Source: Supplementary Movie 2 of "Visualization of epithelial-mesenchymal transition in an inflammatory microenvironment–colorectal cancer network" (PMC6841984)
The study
The authors build a fluorescent reporter intended to follow EMT in living human colorectal cancer cells, and test it with cytokines, growth factors, macrophages and mouse tumour models.

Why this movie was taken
It follows one reporter line, HCT116-VRV3 (human colorectal cancer cells), treated with the inflammatory cytokine TNF-α (20 ng/ml in the paper's 48 h experiments). The cells stably carry a red fluorescent protein (RFP) driven by the promoter of the mesenchymal gene vimentin and followed by the vimentin 3′-UTR; red is meant to report activity of this reporter. Single panel: red is overlaid on a grey transmitted-light image showing cell outlines. Imaged on an Olympus FV10i confocal microscope for 48 h; the file has 48 frames, so about 1 h per frame if evenly spaced (interval not stated). No clock or scale bar is visible in the frames seen. Companion movies show untreated cells and IL-1β-treated cells.

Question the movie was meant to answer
Do reporter signal, cell shape and cell-cell contacts change over time under TNF-α, and if so, how?

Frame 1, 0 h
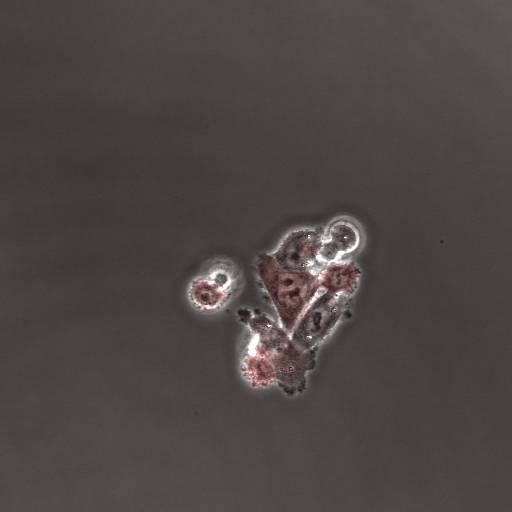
HCT116 cells are colorectal carcinoma cells that grow as adherent islands, held together largely by E-cadherin junctions. TNF-α binding to its receptor activates NF-κB within minutes; in HCT116 cells given the same 20 ng/ml dose, four days of treatment raised Snail, though not Slug, ZEB1 or Twist, lowered E-cadherin and turned cobblestone cells into spindles (PMC3576347). Here the vimentin promoter drives RFP, and the vimentin 3′-UTR adds mRNA-level control, for instance by miR-17-5p, which binds it in other colorectal lines (PMC7524803). RFP therefore reports the output of this reporter rather than vimentin protein, and because the fluorescent protein must mature and probably persists, it will lag behind changes in transcription. The experiment asks whether TNF-α raises that output and loosens the island.

At the start, the cells form one small, tightly apposed island, with a separate RFP-positive cell nearby, a small refractile body against it, and ample free surface around them. The reporter is already on, but unequally: a spread, wedge-shaped cell and several compact ones carry RFP, while adjacent cells are nearly dark. This probably reflects basal promoter activity and clonal variation, although the time since TNF-α addition is not given. Dark, ragged margins suggest active membrane ruffling at free edges. The refractile round cell on the island's border is weakly attached, and could be mitotic or dying.

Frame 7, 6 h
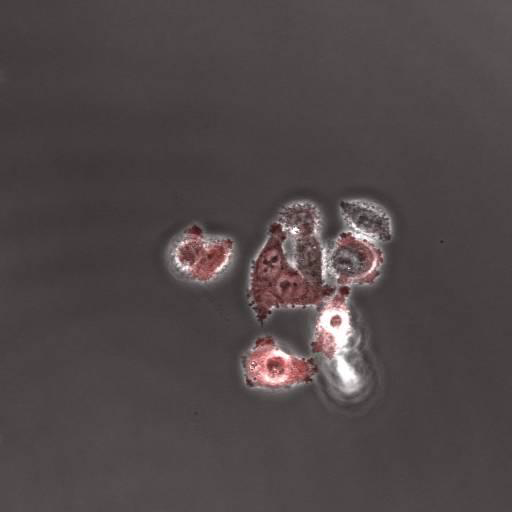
The island is loosening, but through division and rounding as much as migration. The RFP-positive wedge cell drew in its edges by 2 h, appeared as two small rounded cells by 3 h, and then re-spread as an apposed pair, which fits mitosis with both daughters inheriting RFP. Those daughters still adhere, whereas two RFP-positive cells beside them parted between 4 and 5 h. One of the dim cells that bridged to the lower bright cell was replaced by two small round bodies at 3 h, probably daughters, and the other rounded by 4 h; both now lie in a refractile group, opening a gap. Mitosis is likely for the first, but detachment and death are not excluded. The lower bright cell has since flattened and extended ruffled protrusions.

RFP has begun to rise: the wedge cell's daughters, flat again at 4–6 h, are about a third brighter than their mother at 0 h, so neither rounding nor inheritance alone explains it. Several cells remain dark, so induction is not yet broad.

The round border cell from 0 h re-spread by 1 h, so it was not dying; it was probably finishing mitosis or attaching.

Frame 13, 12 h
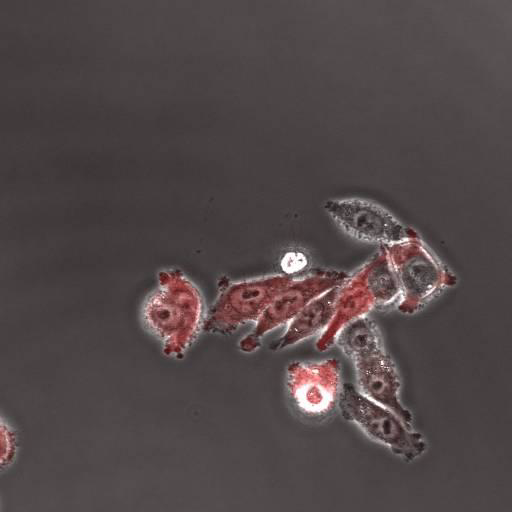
The cells are now changing shape and exchanging neighbours rather than simply dispersing. The separate RFP-positive pair joined the wedge cell's daughters by 8 h, and these cells stretched into parallel spindles by 9–10 h. The daughters partly separated, then realigned in a row with a dim cell and another RFP-positive spindle, while the original pair pulled away and compacted by 12 h. Actin-driven protrusion and rapid junction turnover probably underlie this. It resembles partial EMT, but it is reversible: the lower bright cell also elongated, then retracted.

The refractile cells below the island re-spread as elongated, dim cells by 10–11 h, so the death considered at 6 h is ruled out for most of them. By contrast, the dim cell above the daughters rounded and was replaced by 9 h by a small, bright body that never re-spread, probably an apoptotic cell; TNF-α's role is unproven.

RFP keeps climbing in the cells that already carried it: the wedge cell's lineage is now about 1.7 times its 0 h level, even after dividing. The dim cells elongate while still carrying less RFP than the wedge cell did at 0 h, so shape change does not wait for strong reporter output.

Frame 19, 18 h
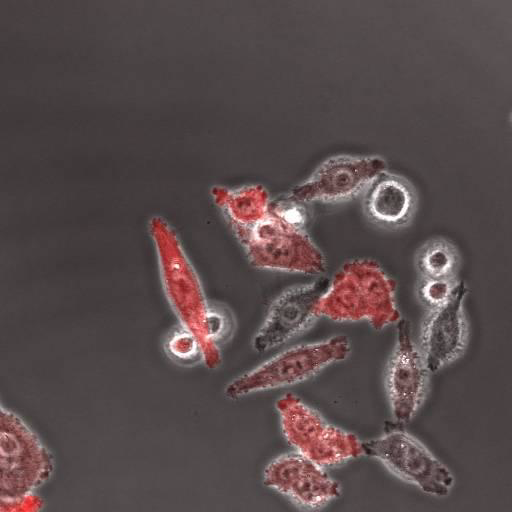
The island has now broken up into scattered spindles and small pairs, while a wave of divisions keeps making new contacts. The row of cells came apart at 13–15 h, and most dim cells now lie separately as spindles, so junctions are probably too weak to resist protrusive pulling. Yet proliferation continues: a central RFP-positive cell rounded at 15 h, and its likely daughters have re-spread together. The RFP-positive spindle on the right split at 17 h, and one of the left pair has apparently just divided beside its elongated neighbour. This argues against EMT-linked growth arrest.

The "lower bright cell" of earlier notes was evidently two cells by this interval: they divided in succession, giving four rounded daughters at 17 h, now a brighter and a paler pair. The suspected apoptotic body is still compact, stuck to passing cells.

RFP is strong in some lineages and has kept rising through their divisions, which inheritance alone would not produce; one lower dim spindle has nearly doubled since 12 h, while others remain dim. New reporter output is therefore accumulating, unevenly. In the untreated companion movie the island is still a single tight sheet with almost no RFP at this time, so the scattering and the rise both fit a TNF-α effect, though only one field of each is shown.

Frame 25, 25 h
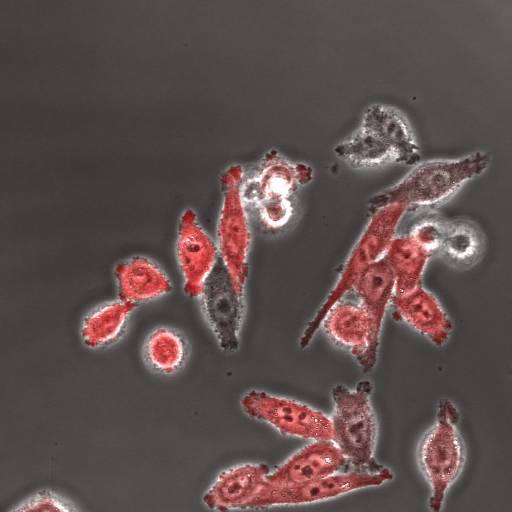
The population keeps proliferating and is now regrouping into loose clusters, so the scattering at 18 h was not a one-way loss of adhesion. The long RFP-positive spindle rounded and divided by 20 h, showing that a fully elongated cell can still enter mitosis; its daughters re-spread, while one cell of this group has rounded again. The dim round cell at the upper right also divided, leaving a dim pair. On the right, two sets of sisters gathered by 20–21 h into overlapping spindles, later joined by another cell. Their partial overlap suggests adhesive contacts without a tight epithelial sheet, though junction proteins are unseen.

RFP has risen in the paler pair of the lower group and, nearly threefold since 18 h, in the lone spindle beside it, which elongated while dim and only later brightened. The dim cell of the lower group has also gained RFP, while the upper pair and a left-hand cell stay nearly dark. Reporter output is thus switching on in lineages that began dim, at different times. Because the untreated companion movie shows a compact island with almost no RFP over the same hours, maturation or ordinary promoter fluctuation alone is an unlikely explanation.

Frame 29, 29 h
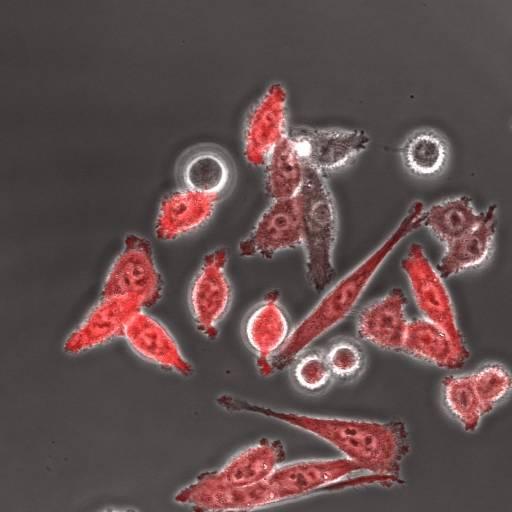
The cells are still cycling and moving as individuals, so the clustering at 25 h was transient: the overlapping right-hand group has come apart again, leaving one very long spindle and a looser trio. The lone spindle rounded by 26 h, split at 28 h and is re-spreading as a pair. The dim cell that left the lower group has also produced two rounded daughters. Rounding alone does not prove mitosis, however, because the round RFP-positive cell on the left re-spread undivided and joined its neighbours. The newly rounded dark cells could therefore be mitotic or only weakly attached.

Contact does not hold sisters together: the dark upper pair separated by 28 h, one rounding at a distance with only thin threads between them. The dim spindle that had bridged to the right-hand group meanwhile drew back onto its lower tip, rounded, and re-spread against the central cells. In the lower group, a cell with a broad ruffled front and a thin tail shows front-rear polarity, probably actomyosin-driven migration with slow rear release.

RFP continues to rise modestly across the population, and the once-dim cell of the lower group gained about two-thirds more while still spread, before it divided. Other elongated cells remain dim, so elongation comes before strong reporter output, or without it.

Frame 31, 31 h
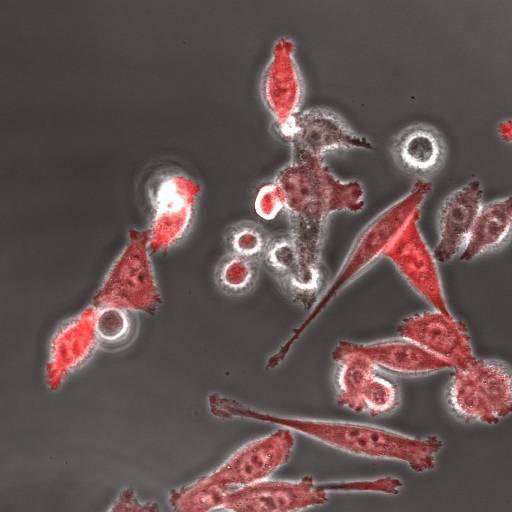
The population is dividing and losing cells at once, while contacts keep reshuffling. The rounded RFP-positive cell near the centre split by 30 h, and the spindle beside it drew itself in on thin retraction fibres, as cells do before mitosis; by 31 h several rounded cells crowd there and I cannot assign parentage. The rounded daughters from 29 h have re-spread and joined the right-hand group. By contrast, the round cell on the left collapsed into a small dark body and a refractile mass, now lying against its RFP-positive neighbour, probably apoptosis, with TNF-α's role unproven. The upper-right round cell remains rounded, so its fate is open.

The polarized lower cell lost its broad front and became a narrow spindle, so that polarity was short-lived.

RFP shows no general rise. One bright cell dimmed within an hour of rounding, probably by leaving the confocal plane, so "dark" rounded cells in earlier notes need not have low reporter output.

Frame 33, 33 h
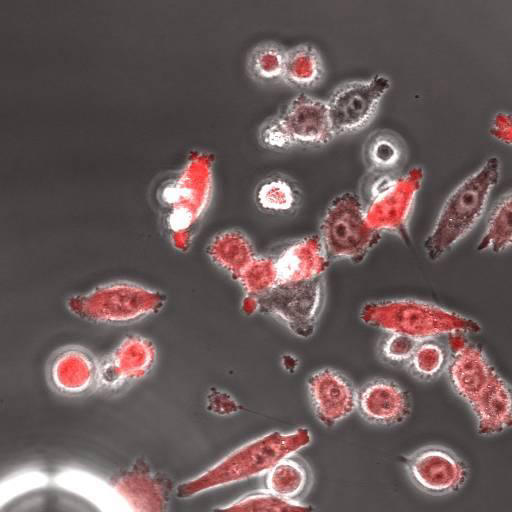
Spindle-shaped cells are entering mitosis one after another, and the most elongated do so by cutting loose their tails. The RFP-positive spindle at the top rounded by 32 h and was two small daughters by 33 h. The long spindles on the right and below each contracted into a round body within about an hour, leaving stranded, weakly RFP-positive fragments where their far ends had gripped. Cortical actomyosin probably pulled in faster than those distant adhesions could release. Elongation is therefore rebuilt each cell cycle rather than being a fixed mesenchymal state.

The dark round cell on the left split by 32 h, so it was mitotic; the upper-right round cell probably re-spread against a dim neighbour, although several round cells there make this uncertain. By contrast, the rounded RFP-positive cell left of the central group turned granular and refractile and stayed so, probably dying.

RFP shows no general rise, and dim cells remain dim.

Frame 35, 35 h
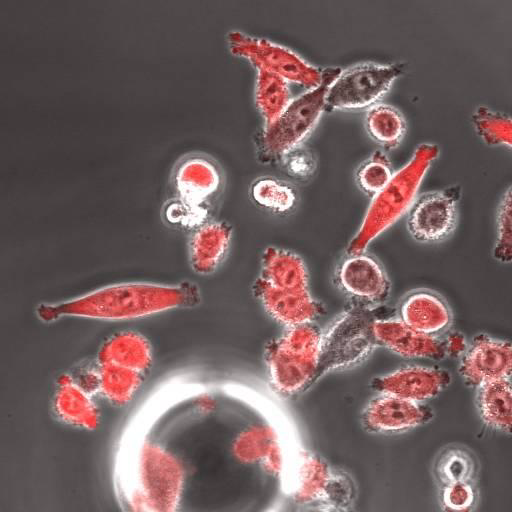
Cell division and re-elongation now run side by side, at both ends of the reporter range. The top daughters went from round to overlapping RFP-positive spindles in two hours, bridging to the two dim cells. The lower-right cell that had cut loose its tail completed division by 35 h, confirming that contraction as mitotic. Two dim spindles and an RFP-positive one have since rounded, probably to divide.

The dim central cell led with a broad ruffled front at 34 h, then moved away from its RFP-positive neighbours trailing a tail. Strong reporter output is therefore not needed for migration.

The two dark round bodies at the upper right became an RFP-positive pair by 34 h. They lie close to where the long right-hand spindle had rounded at 32 h, so they are probably its daughters, and that tail-shedding contraction was mitotic too. A pale round body at left likewise gave way to a bright cell; focal position explains such hourly jumps better than induction. The granular cell is now bilobed but not re-spreading, so death remains likelier than cytokinesis.

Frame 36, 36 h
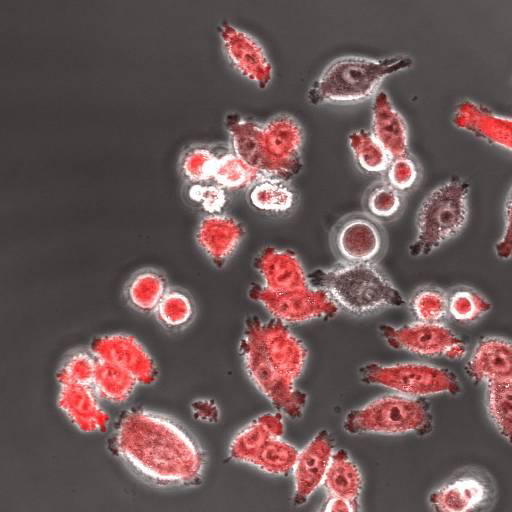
Elongated cells are now completing mitosis fast enough that rounding and splitting both fall within about an hour. The long RFP-positive spindle at left was fully stretched at 35 h and is now two round, touching bodies; the one at upper right was apparently also replaced by two rounded daughters, while the small pair beside it re-spread. The rounded RFP-positive cell on the right has divided too. Adhesion disassembly and cortical actomyosin tension probably drive this abrupt loss of elongation.

Of the dim cells I called probably pre-mitotic at 35 h, one has instead re-spread undivided; the other is now a taut sphere, still likely mitotic.

At the top, one RFP-positive sister and a dim cell pulled away while the rest stayed in contact, so adhesion remains labile.

A small, ruffled RFP-positive fragment without a visible nucleus persists, probably a stranded tail. The bubble over the lower cells has gone, so their altered look is not reporter induction; RFP shows no general rise.

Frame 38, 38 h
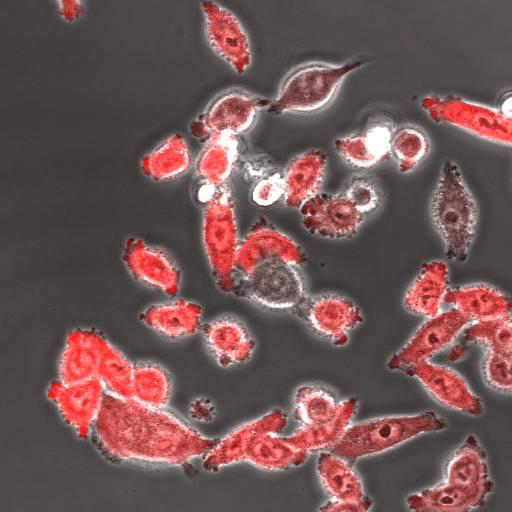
Newly divided cells are regaining adhesion and shape within about an hour, then choosing contacts afresh. The left-hand daughters, still round at 36 h, re-spread as an apposed RFP-positive pair by 37 h and had parted by 38 h; the right-hand daughters instead joined neighbouring spindles end to end. The refractile lower-right cell resolved into two spread cells, so it was probably dividing.

The nearly dark central cell pushed between two touching RFP-positive cells, which ended on opposite sides, one curved around it and the other apparently drawn in at its far end. Weak, rapidly renewed adhesions would allow this. Below, the large oval cell stretched to bridge the bright cluster and a lower chain, so contacts form as well as break.

The granular bilobed cell broke into debris and a refractile remnant, confirming death. The taut sphere gave way to a ruffled dim cell beside a smaller round body, possibly unequal daughters.

RFP is higher than at 36 h, partly because rounded cells have spread back into focus: the large cell gained only about a tenth. The tailed dim cell at the top, however, nearly doubled its RFP, so a lineage that was almost dark at 34 h is switching on late. The nearly dark central cell has not.

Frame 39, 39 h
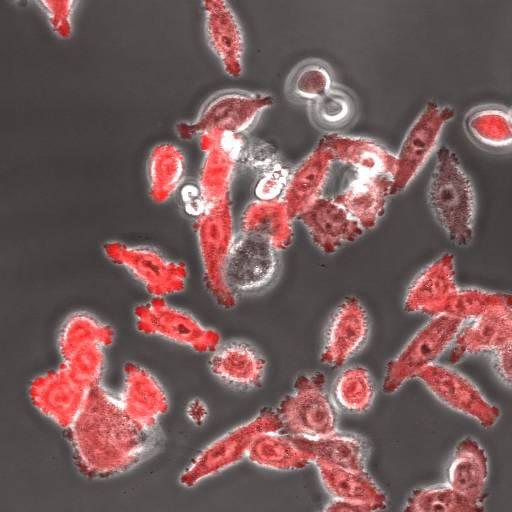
Tail retraction is now remodelling the cell groups faster than adhesion can stabilise them. The large, moderately RFP-positive cell released its bridge to the lower chain and drew in its tail, then extended a thin, nearly RFP-free lamella at its lower-right edge. The bright cluster on its border opened as one cell separated from its neighbours while keeping its contact with the large cell. Junctions therefore seem to fail selectively, probably where protrusion and contraction outpull weak adhesions.

The dim, tailed cell at the top became two touching round bodies within the hour, most likely mitosis, while its former partner stretched into a spindle. Below and to its right, the rounded cells re-spread into a ring of contacts around a gap. The smaller round body probably joined it, so the unequal daughters I suggested at 38 h may just have been re-spreading at different rates.

RFP shows no general rise this hour. The tailed cell went into division with several times the RFP it had at 34 h, so a lineage that elongated while nearly dark can still switch the reporter on.

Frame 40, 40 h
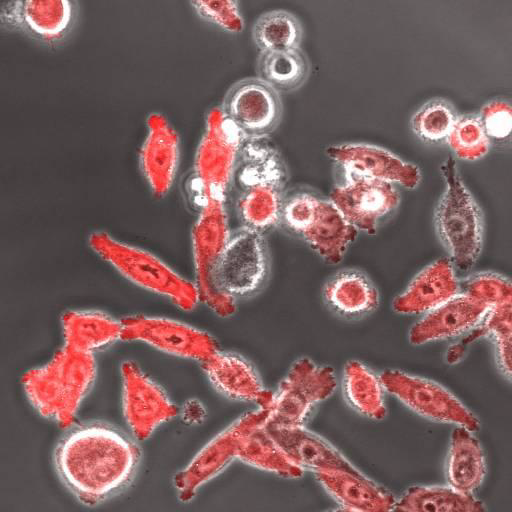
Mitotic-type rounding is now breaking some contacts while re-spreading builds others. The large, moderately RFP-positive cell became a sphere within the hour and let go of the bright cells along its border, so the tail retraction I attributed to remodelling at 39 h may have been its first step toward mitosis. Its size suggests extra DNA content, but that is a guess until it divides. The dim spindle at the top, the curved RFP-positive cell against the nearly dark cell, and one member of the ring also rounded, and the ring opened. These are probably mitotic entries, though death is not excluded.

Nearby, a granular, refractile cell lost its remaining RFP and became debris-like, consistent with death and membrane leakage.

In the left half, by contrast, compact RFP-positive cells stretched into spindles and linked end to end, joining the bright cluster to the lower chain. Adhesion thus remains available to elongated cells.

RFP shows no general rise.

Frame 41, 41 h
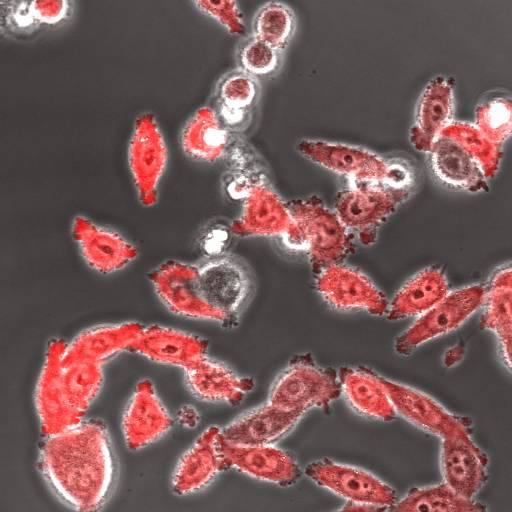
Several of the rounded cells have re-spread without dividing, so my 40 h reading of them as mitotic entries was too broad. The large sphere flattened back into one large cell and regained contact with the bright cluster. This could be transient contraction and de-adhesion, or a mitosis that failed to complete, which would fit its size, but its DNA is unseen. The rounded RFP-positive cell near the nearly dark cell, and probably the ring member, also spread as single cells bridging to neighbours. The dim sphere at the top gave way to a smaller round body beside a refractile one; division is possible but unproven.

Contraction is meanwhile breaking other links. The two stacked RFP-positive cells parted and shortened, the lower curling around the nearly dark cell, while the tailed dim cell at upper right apparently drew in toward its leading tip and joined the re-spreading pair. The bright chain released the lower chain, which gained contact with cells on its other side.

RFP shows no general rise.

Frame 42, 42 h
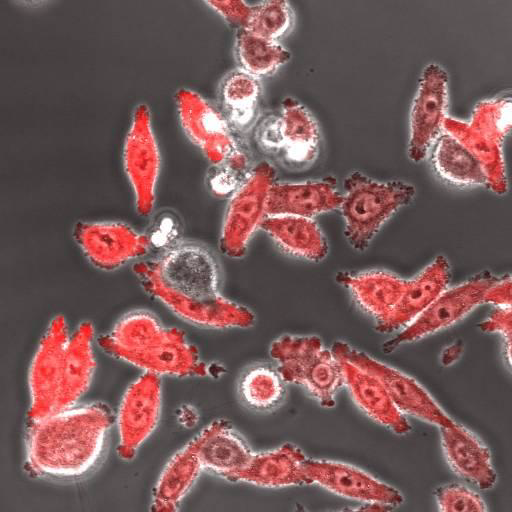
The cells are trading contacts through contraction and re-spreading. The two dim spheres at the top flattened into touching cells, one now against the RFP-positive cell above, which fits daughters rebuilding adhesion after mitosis. The smaller round body below them stayed round beside its refractile partner, so division looks less likely there.

The bright chain broke as its members shortened. Its ragged end cell probably became the nearby RFP-positive sphere, leaving a weakly RFP-positive fragment; mitosis, transient contraction and early death all remain possible. The dim pair in the lower chain also separated: one cell extended a broad ruffled front, while the other joined the row below.

The RFP-positive cell curled around the nearly dark cell has straightened along its side, which argues against engulfment. The large cell drew in part of its margin without dividing, so its earlier rounding still lacks evidence of completed mitosis.

RFP shows no sharp rise this hour, so reporter output is not tracking these rapid changes in shape and contact. It is tracking longer time, though: the daughter at the top, now flat, carries several times the RFP its mother had at 34 h, and more than the brightest spread cell of the first island.

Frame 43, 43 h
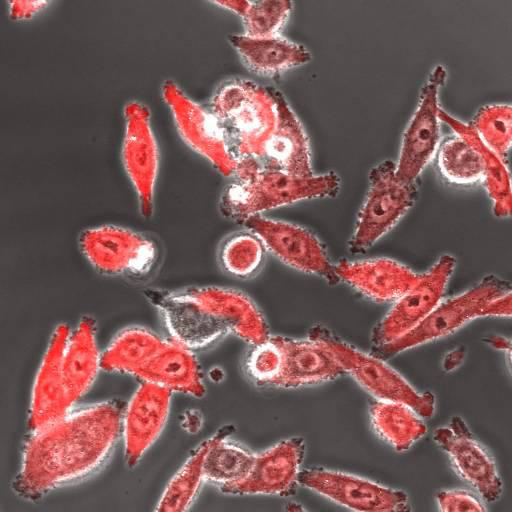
The cells are still trading partners, and the nearly dark cell shows how weakly neighbours hold each other. Its RFP-positive partner now curves over its opposite side, while the dark cell has drawn out a ruffled tip and come to lie against the pair below. Such sliding probably reflects traction outpulling short-lived adhesions.

In the central group, the upright RFP-positive cell has apparently detached and rounded into a sphere, probably entering mitosis, and the spindle it left now meets the right-hand chain tip to tip. The ruffled dim cell instead joined the dim spindle above. The lower sphere is smaller, still undivided, and contacted by the dim cell with the broad front; this makes death or two daughters stacked in depth worth considering.

Around the refractile bodies near the top, spread RFP-positive cells have appeared, so some rounded cells there were viable. The large cell re-spread undivided.

RFP shows no general rise.

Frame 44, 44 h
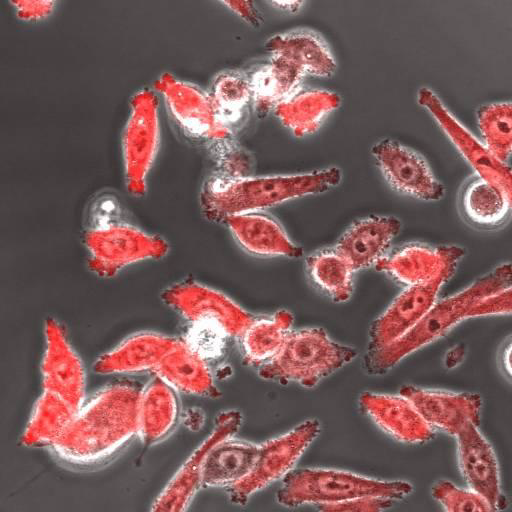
The population is losing one long-followed cell while others rebuild contacts. The nearly dark cell drew in its ruffled tip and became a compact, granular, highly refractile body within the hour, while its RFP-positive partner straightened free above it. That texture suits early death better than the smooth sphere of mitosis, but re-spreading would overturn this.

The lower sphere, by contrast, flattened and put out ruffled protrusions against its dim neighbour. It is alive, so the death I considered at 43 h looks wrong, and no second daughter is evident. The central sphere is no longer round. Judging by position and RFP level, it is probably the lens-shaped RFP-positive cell now under the tailed dim cell, while the spindle it lay beside shortened into the half-spread cell touching the dim cell to the right; the two could be the other way round. Either way it has not yet divided.

That right-hand dim cell has parted from its dim partner. The large cell again retracted its outer edge undivided, probably through contraction.

RFP shows no general rise. The nearly dark cell never gained RFP while almost all its neighbours did.

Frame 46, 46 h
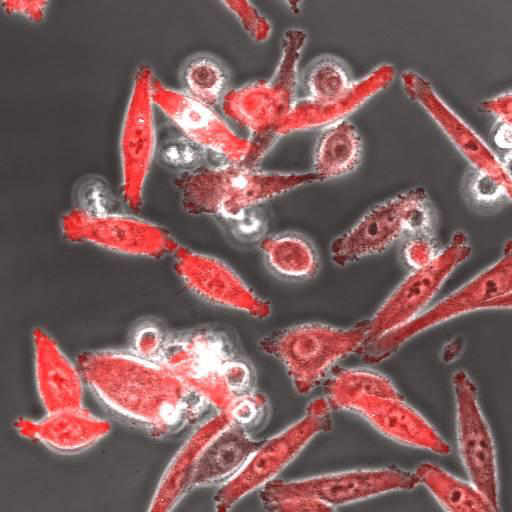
Cell loss is now concentrated in the lower-left cluster. The refractile, granular cell has not re-spread over two hours and lies in a growing heap of debris, supporting death. The narrow RFP-positive cell beside the large cell collapsed within an hour into small, nearly RFP-free bodies, and another bright cell rounded and then shrank, so probably several neighbours died in quick succession. Whether one death provoked the next is not shown, and TNF-α's role is unproven.

The lower sphere rounded again at 45 h and gave way to small rimmed bodies by 46 h. My 44 h dismissal of its death was premature, though small daughters are not excluded. The lens-shaped cell under the tailed dim cell was replaced at 45 h by two refractile bodies, so division or death is possible there.

Survivors still elongate and reconnect: the dead cell's former partner moved away and met a bright neighbour tip to tip, while the ruffled central cell reached the right-hand chain. The large cell remains undivided.

RFP shows no general rise; its losses are local to collapsing cells.

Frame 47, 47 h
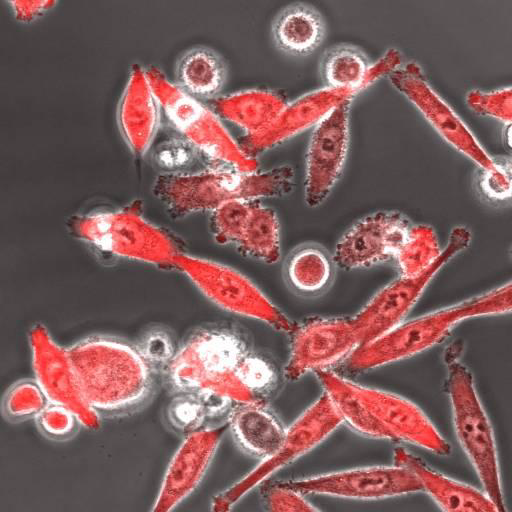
The population ends the movie still cycling, dying and reconnecting. The oval central cell tightened into a smooth sphere, and the lens-shaped RFP-positive cell at left was replaced by two small round bodies, probably daughters. The large cell drew away from the debris heap and contracted into a smooth ovoid without dividing, a less complete rounding than the sphere at 40 h. The dark cell below the heap is rounding too, while the heap itself shows no recovery.

Two touching, ruffled dim cells now lie under the formerly tailed cell, so the refractile bodies there were probably dividing rather than dying. A small round RFP-positive body beside the right-hand chain also spread.

The left-hand chain extended tip to tip onto the central cell, which shortened against its neighbours, linking several spindles through narrow, probably labile contacts.

RFP is now well above its 0 h level in nearly every cell; even the dimmer spread cells exceed the wedge cell that stood out at the start. The hourly plateau since about 37 h may hide further gain, because the brightest cells reach the top of the display range. In the untreated companion movie the cells stay in one cohesive island with only a few weakly RFP-positive members, so the elongated, loosely connected, RFP-rich state, which resembles partial EMT, is probably a response to TNF-α.

